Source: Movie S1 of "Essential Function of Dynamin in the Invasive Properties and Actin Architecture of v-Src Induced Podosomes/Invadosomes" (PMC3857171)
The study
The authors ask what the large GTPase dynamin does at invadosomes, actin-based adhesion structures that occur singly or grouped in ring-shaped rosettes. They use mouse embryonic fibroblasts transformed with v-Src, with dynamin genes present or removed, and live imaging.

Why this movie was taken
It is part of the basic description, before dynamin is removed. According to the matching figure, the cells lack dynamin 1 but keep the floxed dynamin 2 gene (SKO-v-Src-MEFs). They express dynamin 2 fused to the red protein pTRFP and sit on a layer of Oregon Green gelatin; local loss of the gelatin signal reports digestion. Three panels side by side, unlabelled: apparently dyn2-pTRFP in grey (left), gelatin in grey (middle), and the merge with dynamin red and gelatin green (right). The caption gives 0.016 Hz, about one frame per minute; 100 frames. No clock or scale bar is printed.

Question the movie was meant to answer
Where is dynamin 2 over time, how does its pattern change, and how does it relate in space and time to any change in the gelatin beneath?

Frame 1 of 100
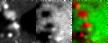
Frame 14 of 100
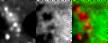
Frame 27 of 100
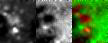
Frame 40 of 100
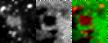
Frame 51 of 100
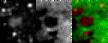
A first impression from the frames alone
Gelatin becomes locally brighter beside the lower site, as if matrix were piled up. Seen: a compact patch of gelatin beside and above the lower depression becomes brighter than its surroundings at about 15, is strong at 23-29, and is brightest near 27, when the depression itself has largely refilled. It then spreads into a bright strip between the two holes at 32-40. The notes describe loss and refilling but not this gain. Established: digestion alone does not raise signal. Inference: protrusive or contractile force may compact or lift gelatin into a ridge between two active sites, which would support mechanical remodelling before the lasting hole. Unquenching of cut fluorogenic gelatin, local uptake or focus could contribute.

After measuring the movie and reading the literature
Gelatin spot brightens beside a fluctuating pit
In one cell, one already bright spot of fluorescent gelatin between two invasive sites became about 40% brighter for roughly eight frames and then faded, but tests in the movie speak against gelatin being pushed there out of the neighbouring pit and leave the cause open.

First, what is missing: this is one episode at one site in one cell. No other movie has a gelatin channel, and there are no z-stacks, beads or inhibitors. The test of lateral piling that could be run came out against it.

A v-Src-transformed fibroblast sits on fluorescent gelatin, with a broad dynamin 2 cluster over one hole and a smaller dynamin site over a shallower pit. The first reader saw the gelatin between them brighten and suggested that matrix was piled into a ridge.

The brightening is seen. After registration, a small disc rises from 124±8 in frames 1-11 to 172±11 in frames 23-29, while intact gelatin nearby does not rise. No other gelatin site in any window tested gained more than 25 grey levels, against 57 here. The merge panel agrees, and the site has little dynamin.

The description needs trimming. The spot was already 42-49 levels brighter than its surround at the start, at the same place within about 1 px. The frame-15 flash lies about 3 px away, with a dynamin spot on it at frame 16. The later strip shows no lasting gain except at its lower-left end; both holes darken around it.

Matrix pushed out of the pit should deepen the pit as the patch brightens. Instead the two brighten together (r = +0.74 in frames 23-33), and the pit deepens again as the patch fades. The total signal of the region is unchanged, which first looked like redistribution, but the balancing loss on the right flank was complete by frames 12-14 and stayed at 105 while the patch rose. Neither neighbour pays for the gain when it happens. A vertical lift or a local focus change is not excluded.

The ordinary alternative is taken-up or loose gelatin over the coating, adding light because the live imaging is not described as optically sectioned. Bright specks appear in the paper's larger view, and fibroblast-like cells take up Oregon Green gelatin. Against it, the patch hardly moves, and only 1 of 6 tracked bright-spot tracks moved relative to the coating. My inferred odds are 35% for this, 25% for height or focus, 20% for piling, and 20% for unquenching, artefact or other causes.

The source paper reports only gelatin loss, though its '24 min' zoom, resembling frame 31, shows the bright spots. Nearest opened papers concern uptake and invadopodial force; I found no report of this local gain. What is seen is a real, brief, local gain; its cause is untested.

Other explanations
(a) Local height or focus change of fixed gelatin, no lateral transport: about 25%. FOR: fixed position on a pre-existing spot; pit and patch brighten together. AGAINST: overall sharpness is flat and nearby gelatin is unchanged. Needs z or reflection data; not available.
(b) Mechanical piling of gelatin from the pit or flank (first reader): about 20%. FOR: lower-box total unchanged, 24,098±880 (frames 1-11) against 24,269±1,105 (23-29). AGAINST: the pit fills as the patch rises (deficit 1,351-1,896 falling to 1,131; patch-pit r = +0.74 in 23-33, -0.07 in 1-22), opposite to transport out of the pit. The flank loss that balances the total came first: flank 123, 116, 102 by frames 12-14, then 105, 105, 105 through 15-29 while the patch rose, and patch-flank r is +0.47 in frames 23-33. So neither neighbour pays for the gain when it happens. Bead, actin or myosin tests: not available.
(c) Unquenching of cut gelatin: about 10%. The coating is fixed Oregon Green gelatin, not described as self-quenched.
(d) Artefact (8-bit display data, compression, residual drift, bleed-through) or other causes: about 10%. Measured controls disfavour these.

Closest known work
Nearest opened: PMC3390374: stellate and pancreatic cancer cells internalise Oregon Green 488-gelatin. Same fluorescent material; differs in cells, gelatin added to cells rather than a fixed coating, no invadosomes, no timed local gain.
PMC7065877 (opened): invadopodia indent an elastic support coated with fluorescent gelatin; force linked to degradation. Passages read report loss, not a bright patch.
PMC4103095 (opened): gelatin under puncta against surround, corrected for irregular gelatin; passages read treat loss.
PMC3423073 (opened): microglial podosomes, fluorescent fibronectin loss judged not phagocytosis.
PMC9189428 (not opened, abstract): podosome-bearing monocytes indent and pull the substrate.
PMC3857171: source paper, opened.
Left as new: only a single transient local gain beside an invadosome site, cause unknown.

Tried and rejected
Rejected as the cause: global gain or bleaching (neighbouring gelatin flat); drift (registered); noise (null over sites and windows); red bleed-through (patch is dynamin-poor, bright dynamin spots give no consistent green rise); panel artefact (merge green agrees); repeated frames.
Against the piling reading: pit and patch rise together, and flank loss precedes the gain. Conservation of the total is not a clean test: scatter about 4%, black-clipped display data, and the flank timing undoes it.
Against my own first reading (vesicle): only 1 of 6 puncta tracks moves, and the patch does not. In the first version I relied on that one moving punctum; I have lowered the probability from 45% to 35%.
A first peak search gave false maxima at the box edge and was replaced by fixed discs. Movie S2 has no gelatin.

